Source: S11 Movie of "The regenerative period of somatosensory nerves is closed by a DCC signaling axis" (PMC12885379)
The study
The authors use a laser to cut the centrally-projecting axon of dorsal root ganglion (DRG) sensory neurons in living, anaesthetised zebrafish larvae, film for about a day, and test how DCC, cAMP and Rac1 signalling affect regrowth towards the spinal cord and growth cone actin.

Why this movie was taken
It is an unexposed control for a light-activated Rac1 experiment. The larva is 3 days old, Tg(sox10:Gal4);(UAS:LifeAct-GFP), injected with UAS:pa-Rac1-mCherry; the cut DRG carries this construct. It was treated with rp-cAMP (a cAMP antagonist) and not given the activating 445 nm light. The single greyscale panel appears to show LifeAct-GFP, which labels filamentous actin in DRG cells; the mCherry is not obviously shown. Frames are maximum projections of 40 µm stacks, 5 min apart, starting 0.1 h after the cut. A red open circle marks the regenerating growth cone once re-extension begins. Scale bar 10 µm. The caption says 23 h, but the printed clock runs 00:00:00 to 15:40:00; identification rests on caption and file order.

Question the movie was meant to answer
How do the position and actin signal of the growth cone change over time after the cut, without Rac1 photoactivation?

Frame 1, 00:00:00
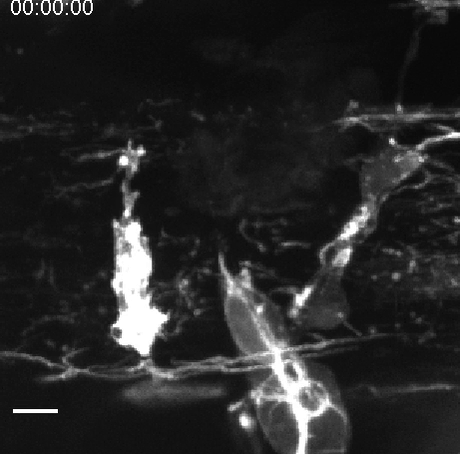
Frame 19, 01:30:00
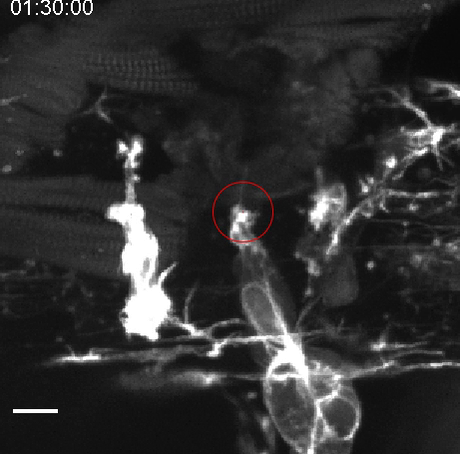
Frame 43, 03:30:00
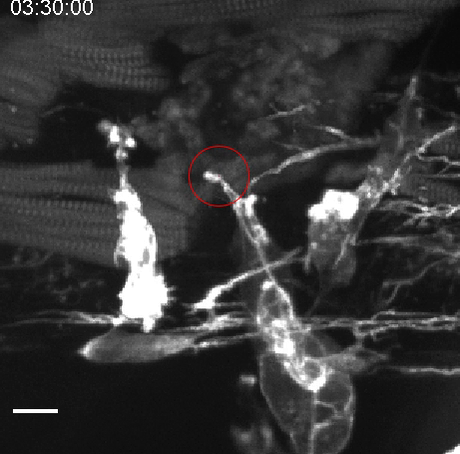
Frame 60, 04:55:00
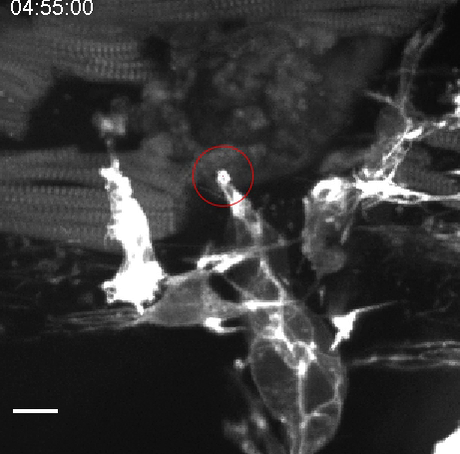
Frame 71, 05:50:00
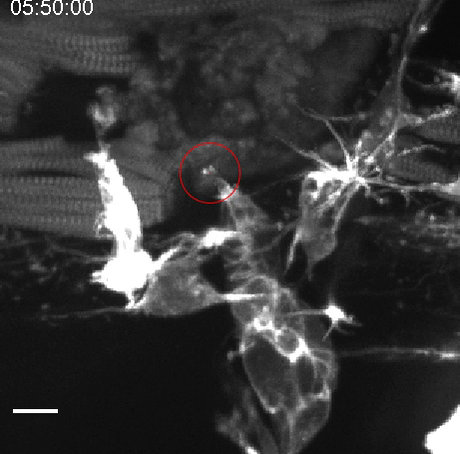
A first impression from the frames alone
A rim-lined oval body just under the cone sinks back toward the ganglion while the tip advances. Seen: at 00:50-01:20 a pale oval with a LifeAct-rich rim fills the process just behind the cone. By 02:40-03:30 the similar oval lies in the ganglion neck, roughly 8 µm ventral of its first position, and a thin shaft spans the gap. Inference: if this is the injured neuron's soma or nucleus, the early shaft forms partly because the body withdraws as the tip holds and advances, so tip displacement understates neurite lengthening. If it is a glial cell, the axon is being unsheathed as it regrows. The notes treat the pale outline as a sheath and do not follow this body. Projection makes it unclear that one body is tracked throughout.

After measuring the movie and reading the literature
Cell beside cut nerve sinks toward the ganglion
In one fish larva, about 80 minutes after a sensory nerve fibre was cut, an oval cell body just under the regrowing tip drew back toward the ganglion within minutes; its place suggests a supporting (glial) cell rather than the injured nerve cell, but no marker in the movie proves this.

The tests that would settle this could not be run: there is no cell-type marker, mCherry channel or z-stack for this animal, and 0 of 5 other movies show the event. What follows is one body in one movie.

Seen: a pale oval with an actin-rich rim lies under the growth cone from the first frame and reaches its base until frame 16. In frames 17-18, about 01:20-01:25, its upper edge drops, about 6 µm by frame 21, leaving a dim envelope. Another drop follows at frames 27-29. Upper muscle moves less than a pixel dorsoventrally and the ganglion about three pixels, so drift is not the cause.

The first reader's account needs limits. The body can be followed only to about frame 21; a second dome then appears inside it, and the body at frame 28 may be that lower one. Signal in the band falls as the oval shrinks, which one compacting body would not predict. Timing with the tip is mixed: it rises 8 px during the first drop, slips back with no net gain by frame 26, then truly advances with the second drop. The neck ovals later move back up.

Identity is inferred. In S2 Movie, where glia and neurons have separate colours, glial nuclei sit in just this place beside a thin axon, with the neurons below. A bright line runs along the right of the oval before it withdraws, in 8 of 8 sampled frames at two levels but clearly in 3 of 8 at a third, and it may be the oval's own rim. In Fig 6F a similar oval is visible before injury, and the marked mCherry puncta are in the ganglion. I put a flanking glial cell at about 60%, overlapping bodies at 18%, the injured neuron at 15%. If it is glial, the idea that tip position understates neurite growth does not follow; the authors' Fig 4G already measures cone to ganglion (legend).

Among three LifeAct movies, S12 alone has a similar cell, and it stays put; S3 and S5 have none to follow. The dorsal-most nucleus in S2 moves dorsally, and in S1 wanders.

The paper reports dorsal glial movement at 3 days and says it tracked nuclei, not membranes. Nearest is PMC6098834: ensheathing cells moved to the base of a peripherally cut DRG axon in 5 of 5 ganglia. What remains new is one possible example after central axotomy. Cause and effect on growth are untested.

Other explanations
(a) Soma or nucleus of the injured neuron withdraws: 15%. For: the line may be its rim; DRG somata can lie like 'beads on a string'; the second drop coincides with tip advance. Against: position matches S2 glia; neurons lie below; line alongside precedes withdrawal. (b) Two or more bodies at different depths, one fading as another shows: 18% as the whole explanation, and about even odds for frames 22-30 alone. For: second dome, falling signal. Against: frames 16-18 show a sharp rim displaced in two successive steps. (c) Rounding and division of a progenitor: 5%. For: rim brightens at frame 17, cross-line at 22-23. Against: the line is gone by frame 24 and no two daughters were followed. (d) Drift or focus: 2%; muscle and ganglion are stable.

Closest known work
Nearest: PMC6098834 (opened), Nichols, Green and Smith 2018: after peripheral DRG axotomy at 72 hpf, the responding ensheathing cell ended at the soma site where the injured axon begins in 5 of 5 DRG; ensheathing projections also retract at the dorsal apex as an axon first extends. Same: larval zebrafish DRG, 3 days, sox10 cells, laser axotomy, movement to the base of the cut axon. Left as new: one example after central axotomy, filmed with LifeAct under a live growth cone, identity unproved. PMC5397050 (opened): DRG glia travel dorsally with pioneer axons, opposite direction, uninjured. PMC5561127 (opened): retrograde axon extension, cell bodies moving away from anchored tips; relevant only if the oval is the neuron. PMC12885379 (source, opened): dorsal glial nuclear movement after central axotomy. PMC6996490, PMC4457030 (abstracts only): DRG root regeneration and Schwann cell-axon interaction.

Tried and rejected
Gradient edge finding failed after frame 22 because the bright neck dominates. The half-maximum edge is lost in the cone base before frame 17. Axial kymographs were smeared by sideways drift. The strand measurement was inconclusive in frames 1-3 and at s=120. Cell division was considered and not supported. A first script failed on an import, and the S2 scale bar could not be read, so S2 distances are approximate. My earlier statement that the tip did not advance during most of the sinking was too strong and is corrected. Lengthening of the neurite is not claimed because the neuron's soma cannot be identified.

